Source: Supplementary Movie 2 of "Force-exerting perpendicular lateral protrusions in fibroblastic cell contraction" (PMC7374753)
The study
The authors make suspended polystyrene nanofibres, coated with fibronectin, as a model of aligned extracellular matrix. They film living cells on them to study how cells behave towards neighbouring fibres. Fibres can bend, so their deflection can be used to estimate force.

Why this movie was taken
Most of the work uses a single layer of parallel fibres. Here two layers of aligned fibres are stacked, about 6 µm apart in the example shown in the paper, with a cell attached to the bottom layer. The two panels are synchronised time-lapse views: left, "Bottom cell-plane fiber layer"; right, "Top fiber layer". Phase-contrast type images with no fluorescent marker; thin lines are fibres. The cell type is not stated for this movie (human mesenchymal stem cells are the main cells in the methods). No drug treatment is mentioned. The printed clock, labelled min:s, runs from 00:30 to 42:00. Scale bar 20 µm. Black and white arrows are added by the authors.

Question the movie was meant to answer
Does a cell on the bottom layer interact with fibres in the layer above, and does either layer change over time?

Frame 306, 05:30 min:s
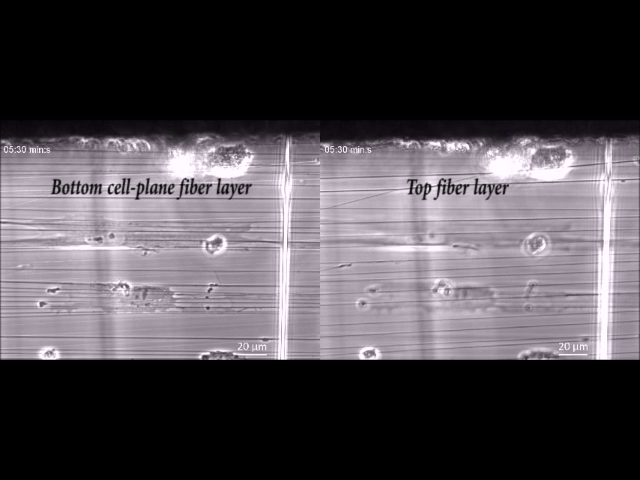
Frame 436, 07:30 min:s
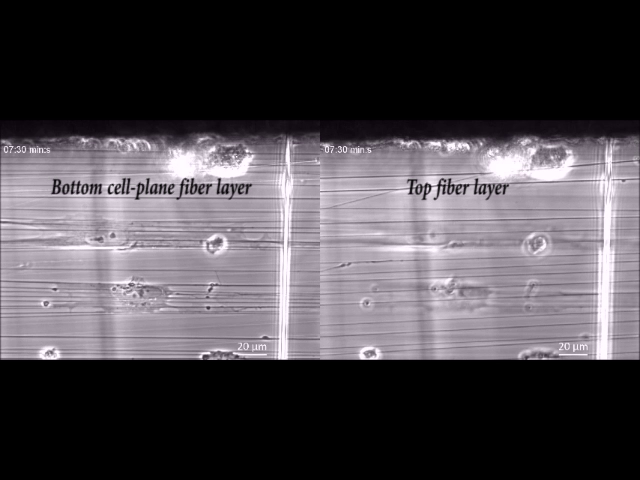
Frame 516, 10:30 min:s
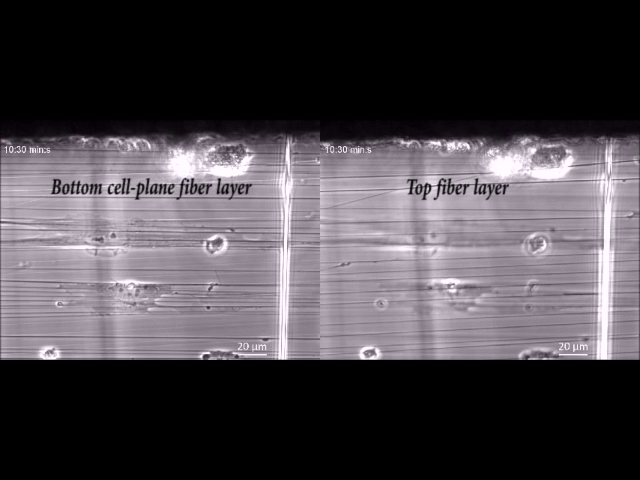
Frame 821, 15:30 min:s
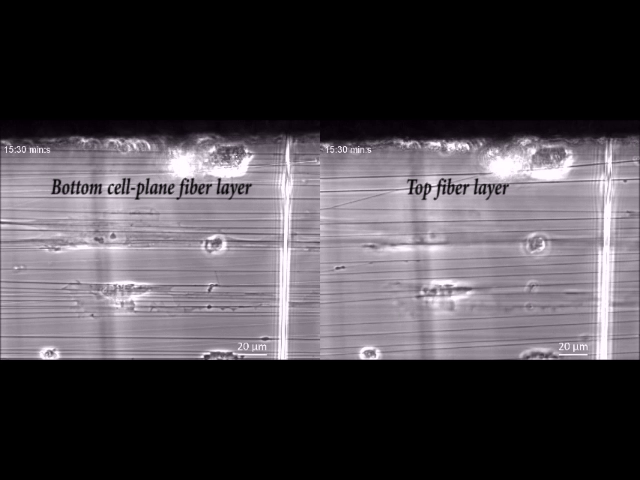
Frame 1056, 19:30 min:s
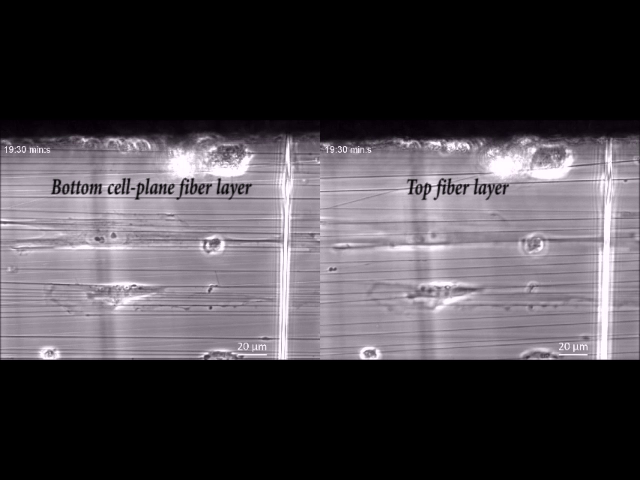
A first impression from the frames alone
One ruffle runs along almost the whole visible neighbour in one direction, while ruffles on the opposite edge run the other way. Seen: a dark folded ruffle appears beside the rounded cell about 01:00, passes the nucleus and leaves at the far tip about 22:00. It covers roughly 120 µm at about 6 µm/min, and is assumed to be the same front across the 07:30-09:30 image gap. From about 19:30 a far-edge ruffle moves the opposite way and becomes a spreading front. Both edges therefore share one sense of rotation. Inference: a self-propagating actin wave confined to the cell edge and circulating round a fibre-shaped cell, or bulk membrane flow. The steady speed past the thick nuclear region favours a wave but does not prove it.

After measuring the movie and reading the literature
Long ruffle waves on a fibre cell
In one fibre-stretched cell, three strong membrane ruffles travel along the edges at about 4 to 7 µm per minute, two one way on one edge and one the other way on the opposite edge; weaker ruffles seem to break this pattern, and no ruffle was seen to go round an end of the cell.

First, what could not be tested: this movie has no actin label, no surface beads and no drug, and it shows one cell. The cause of the movement, and any handedness, are therefore open.

What is seen is clear enough. On the edge facing the central cell, a dark, fan-like ruffle starts left of the rounded body, passes the nucleus and leaves the image near 22:00. One line at 5.7 µm/min fits it in both panels, although segment speeds range from 4.7 to 7.2. Continuity over the two-minute gap is inferred from that line. On the opposite edge a second ruffle appears mid-cell around 10:00-13:00, earlier than the first reader stated, and runs the other way at about 4.7 µm/min. A third follows the first edge leftward from about 28:00. These three strong tracks all agree with the first reader's single sense of rotation.

Four weaker ruffles appear to break it: a rightward one on the first edge, second arms of the two later ruffles, and a late leftward one on the second edge. None is cleanly confirmed by the free line scan; they rest on eye and guided tracking. The scan itself has a weakness: all six cell-free control scans also beat their shuffled nulls, so the strong tracks rest on direction contrast, agreement between panels and visible ruffles. In the paper's own wave movie, four of ten windows pass, with both directions on both edges, but three are borderline. Circulation is thus not established: no ruffle is seen turning a tip, and the second ruffle is born mid-cell while the first is still running.

Transport of the cell interior is unlikely, since nucleoli, a dark spot and the rounded body move under 5 px while the first ruffle moves about 180. Edge-confined membrane flow is not excluded.

The kind of wave is already in the source paper: actin-rich ruffles spiralling about the fibre axis at 6.58 µm/min and forming at multiple places (Figs 1 and 2 viewed). Point starts, splitting and reversal are known for fibroblast dorsal ruffles, and coiling ruffles on fibres turn both ways. A possible extra, that a front on one edge seeds a ruffle opposite, fits one of two births and had no chance test. What is new is a modest two-edge record of a known wave in one cell.

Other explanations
1. A consistent rotational sense around this cell's outline (about 15%). For: 3 of 3 strong tracks fit. Against: C starts mid-cell while A is still running; 4 weak tracks run the other way, none cleanly confirmed; 0 of 3 strong tracks are seen to turn a tip (A leaves the image); Movie 7 does not reproduce it. Not excluded; not established.

2. Edge-confined membrane or cortical flow carrying ruffles (about 10%). Against: inner marks stay put. Missing test: surface beads.

3. Spreading lamellipodial front alone (about 5%). C on the right has an advancing arc, so part of C may be spreading; A passes along an occupied edge beside the nucleus.

4. Artefact (under 1% for A and C): drift at most 0.3 px, same track in both panels, visible ruffles. The lenient null means scores alone would not exclude this.

Remaining few percent: mixtures.

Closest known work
Nearest opened: PMC7374753 (source, passages): same kind of wave, speed and spiralling; direction on the two edges is not given in the passages read.

PMC4289068 (opened at passages): dorsal ruffles on fibroblasts start at a point, split into two pulses, may reverse at nucleus or edge, form spirals; flat cells, and waves usually avoid the nuclear region.

PMC10497540 (opened at passages): ruffles coil round suspended fibres in both senses; motion is around the fibre, not along the cell.

PMC3914813 (opened at passages): cites lateral waves round the circumference and bulges splitting and travelling both ways, on flat substrates.

PMC5481797: abstract only. Guetta-Terrier 2015, 'Protrusive waves guide 3D cell migration along nanofibers': not opened, known only as a reference in PMC10497540; by title probably the closest prior, so novelty is capped.

LEFT AS NEW: a two-edge time record of three such waves in one cell in a double-layer fibre scaffold, including passage beside the nucleus.

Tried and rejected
Single-sense circulation: not established, and not cleanly refuted. Bulk flow of the cell interior: not supported by stationary marks. Shuffle null: found too lenient, since 6 of 6 cell-free control scans exceeded it. Free scan of the 4 weak tracks: 3 inconclusive, 1 not run. Movie 7: 6 of 10 windows at or below null, 3 of the other 4 borderline. First scale-bar search used wrong rows. Movies 1 and 16 not quantified. PMC4639865 not in the open collection; two searches for nanofibre protrusive waves did not return Guetta-Terrier.

